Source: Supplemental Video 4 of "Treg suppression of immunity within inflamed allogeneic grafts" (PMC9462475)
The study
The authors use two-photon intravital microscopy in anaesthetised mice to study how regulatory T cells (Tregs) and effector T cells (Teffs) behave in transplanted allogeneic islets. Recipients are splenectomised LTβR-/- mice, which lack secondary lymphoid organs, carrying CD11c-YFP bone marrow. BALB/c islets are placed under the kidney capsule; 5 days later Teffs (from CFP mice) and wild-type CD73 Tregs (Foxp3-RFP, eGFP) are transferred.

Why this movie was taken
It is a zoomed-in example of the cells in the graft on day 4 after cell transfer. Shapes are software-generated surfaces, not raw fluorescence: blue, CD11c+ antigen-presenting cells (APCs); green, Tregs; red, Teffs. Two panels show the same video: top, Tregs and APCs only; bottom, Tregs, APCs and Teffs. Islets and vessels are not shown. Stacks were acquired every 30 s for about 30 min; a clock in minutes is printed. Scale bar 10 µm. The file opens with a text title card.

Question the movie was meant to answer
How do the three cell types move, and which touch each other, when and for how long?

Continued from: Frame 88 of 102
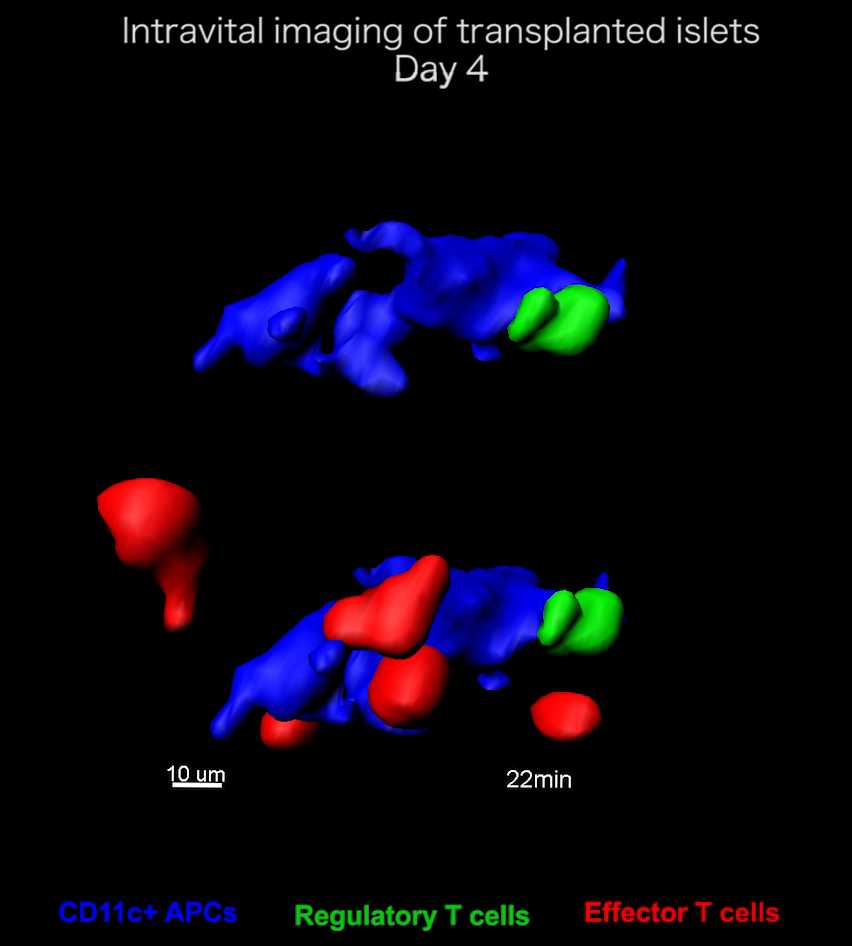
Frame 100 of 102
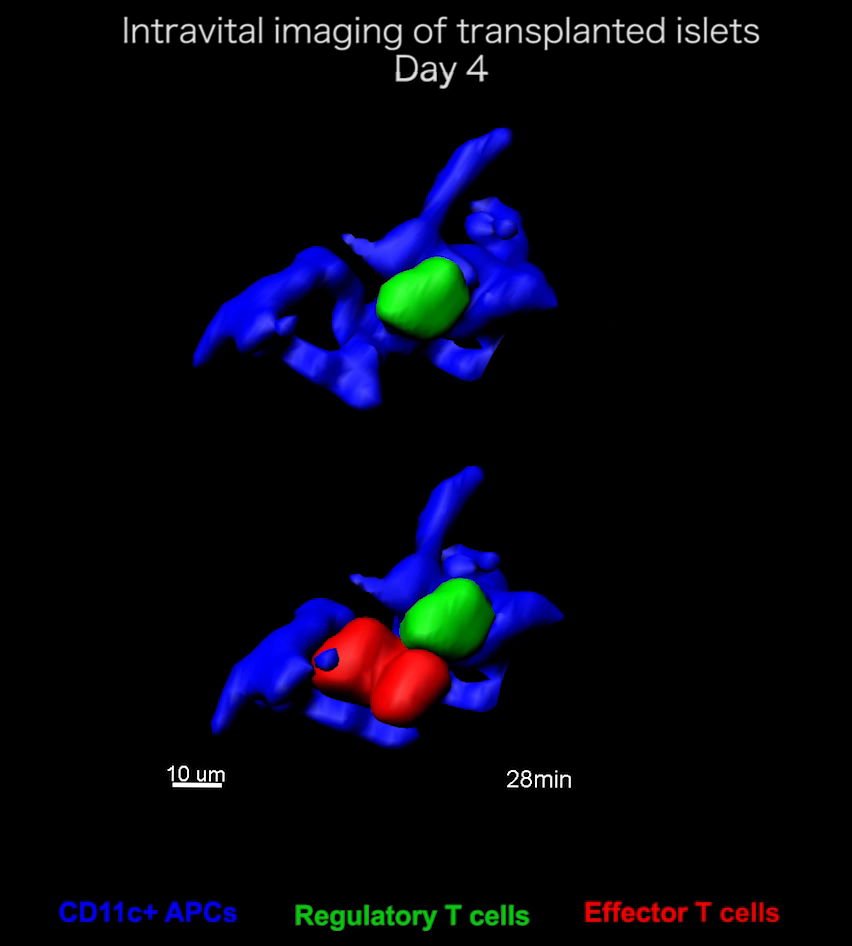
The Treg returns to the Teffs after its excursion, so the separation at 22 min was a pause in a repeated association. Its two lobes merge by 23 min, making a second Treg less likely. It lingers at the branched mass's far end until 25 min, then moves back with steps of about 6, 9 and 11 µm, lengthening to about 27 µm before rounding. By 28 min it again borders the basal Teff in projection, with APC surface behind both. If it is one cell, it has stayed on this network for about 25 minutes.

The basal Teff's body shifts only 1–3 µm per minute, still consistent with antigen-held arrest, but it shows a thin neck with a rounded end at 25–26 min that is gone by 27 min, perhaps a probing projection. Another Teff emerges from behind a process of the elongated compact APC at 24 min and joins the basal Teff by 26 min, replacing the upper Teff as its partner. From 25 min it surrounds a knob of that process. With Teff surface around APC surface, this is the best-supported Teff–APC contact of the movie.

The outlying Teffs reach the upper Teff by 25 min, but this group is gone by 28 min. A long APC process appears as they vanish, so a depth or threshold change could explain both; departure is unproven.

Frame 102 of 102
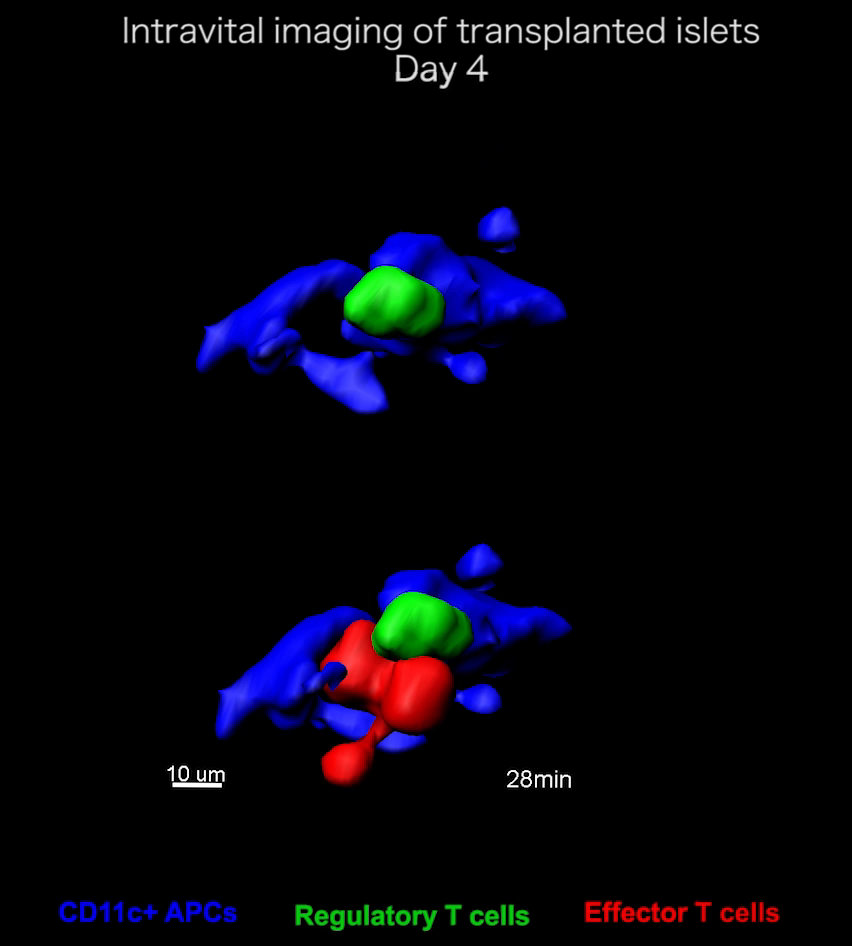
The Treg ends the movie still on the APC network, pressing further into the Teff pair. It crawls about 6 µm toward the pair while nearby APCs shift only 1–2 µm, so this is real migration. It now overlaps the basal Teff's partner, which still surrounds a knob of the compact APC's process, and borders the basal Teff in projection. Its leading edge also meets the compact APC's arm again. This makes a strong candidate for a Treg, a Teff and one APC sharing a site, although the Treg's own contacts are unresolved in depth.

The basal Teff's body shifts only about 2 µm, still consistent with antigen-held arrest, but the thin neck with a rounded end seen at 25–26 min is back, reaching some 15 µm away from the Treg. Its recurrence at the same side favours a projection that comes and goes over a chance merger, though another Teff joined by surface rendering is possible. The long APC process disappears in one step, probably a threshold or depth change rather than retraction.

If it is one cell, the Treg stayed with this network from about 3 to 28 min, roaming rather than anchoring, moving from the compact APC to the branched mass and back, and repeatedly meeting slow Teffs. Such sharing would suit CTLA-4- or adenosine-mediated restraint, but one selected example, with depth unresolved, does not demonstrate suppression.

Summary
In this islet graft, recipient APCs form a branched network that T cells crawl over and share. By 1 min several Teffs already crowd it. One Treg reaches a compact APC by 2–3 min and, if it is a single cell, stays on the network until 28 min, but not on one APC. It apparently slips behind the compact APC (nearly hidden at 6 and 8 min), crawls along its arm between two Teffs (10–13 min), reverses and re-probes (15–16 min), then rejoins the steadiest Teff pair (17–18 min). By 19 min it has moved onto the branched mass, and by 22 min it is about 33 µm from the compact APC. It returns to the basal Teff by 28 min, again beside the compact APC. The basal Teff moves mostly with the APCs, whereas outer Teffs come and go.

Antigen could hold the slow Teffs, but the study's wider views show Teffs and APCs packed between islets, so crowding alone brings them close. Known Treg mechanisms, such as CTLA-4 removal of costimulatory ligands and CD73-generated adenosine, could act at this range. The movie shows none of them acting.

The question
The movie answers this partly. The Treg roams, often several and up to about 12 µm/min, while staying with one APC network for about 25 min (frames 42–102). Its association with the compact APC lasts about 14–16 min at first (frames 42–76). Its best-supported APC contact is at 10 min, with APC surface behind and in front of it (frame 60). Teffs are mixed: the basal one is nearly stationary, while another crosses the network at about 17 µm/min (frames 72–76). The clearest Teff–APC contact is a Teff surrounding an APC knob from 25 to 28 min (frames 94–102).

Treg, Teff and APC meet in projection at about 10–21 min (frames 60–84) and again at 28 min (frames 100–102), separating at 22 min (frame 88). Stacks are shown about 50 s apart, so shorter breaks are missed. Unresolved depth, flickering or merging surfaces and uncertain identities leave true touch and exact durations open. One selected example cannot show how common this is.

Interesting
1. The Treg leaves a Teff pair and returns about six minutes later. Serial visits could let one Treg restrain several Teffs without a fixed synapse. I am moderately confident of the return, but not of its purpose. Test: track many Tregs in 3D against randomised positions, with a Teff calcium or NFAT reporter.

2. The Treg keeps roaming where the basal Teff stays nearly still on the same network. CTLA-4 is a doubtful cause: with human alloreactive cells it reversed the stop signal in Teffs but did not affect Treg motility (PMC3871694). Weaker antigen recognition by the Treg is possible. The Teff may be held by MHC II, as CD4 T cells are in diabetic pancreas (PMC5778106), or slowed by Tregs, as cytotoxic T cells are in retroviral infection (PMC10371334). It was already slow at 3–4 min, before this Treg came near, which argues against this Treg as the sole cause. Confidence is moderate for the contrast and low for the cause. Test: block MHC II or deplete Tregs and measure Teff speed relative to APCs.

3. The basal Teff repeatedly sits beside other Teffs, and its partner appears to change by 26 min. Teffs might exchange IL-2 or simply share an attractive APC; the new partner's grip on an APC process favours the second. Confidence is low, because surfaces merge. Test: label Teffs in two colours and compare pairing with and without IL-2 blockade.

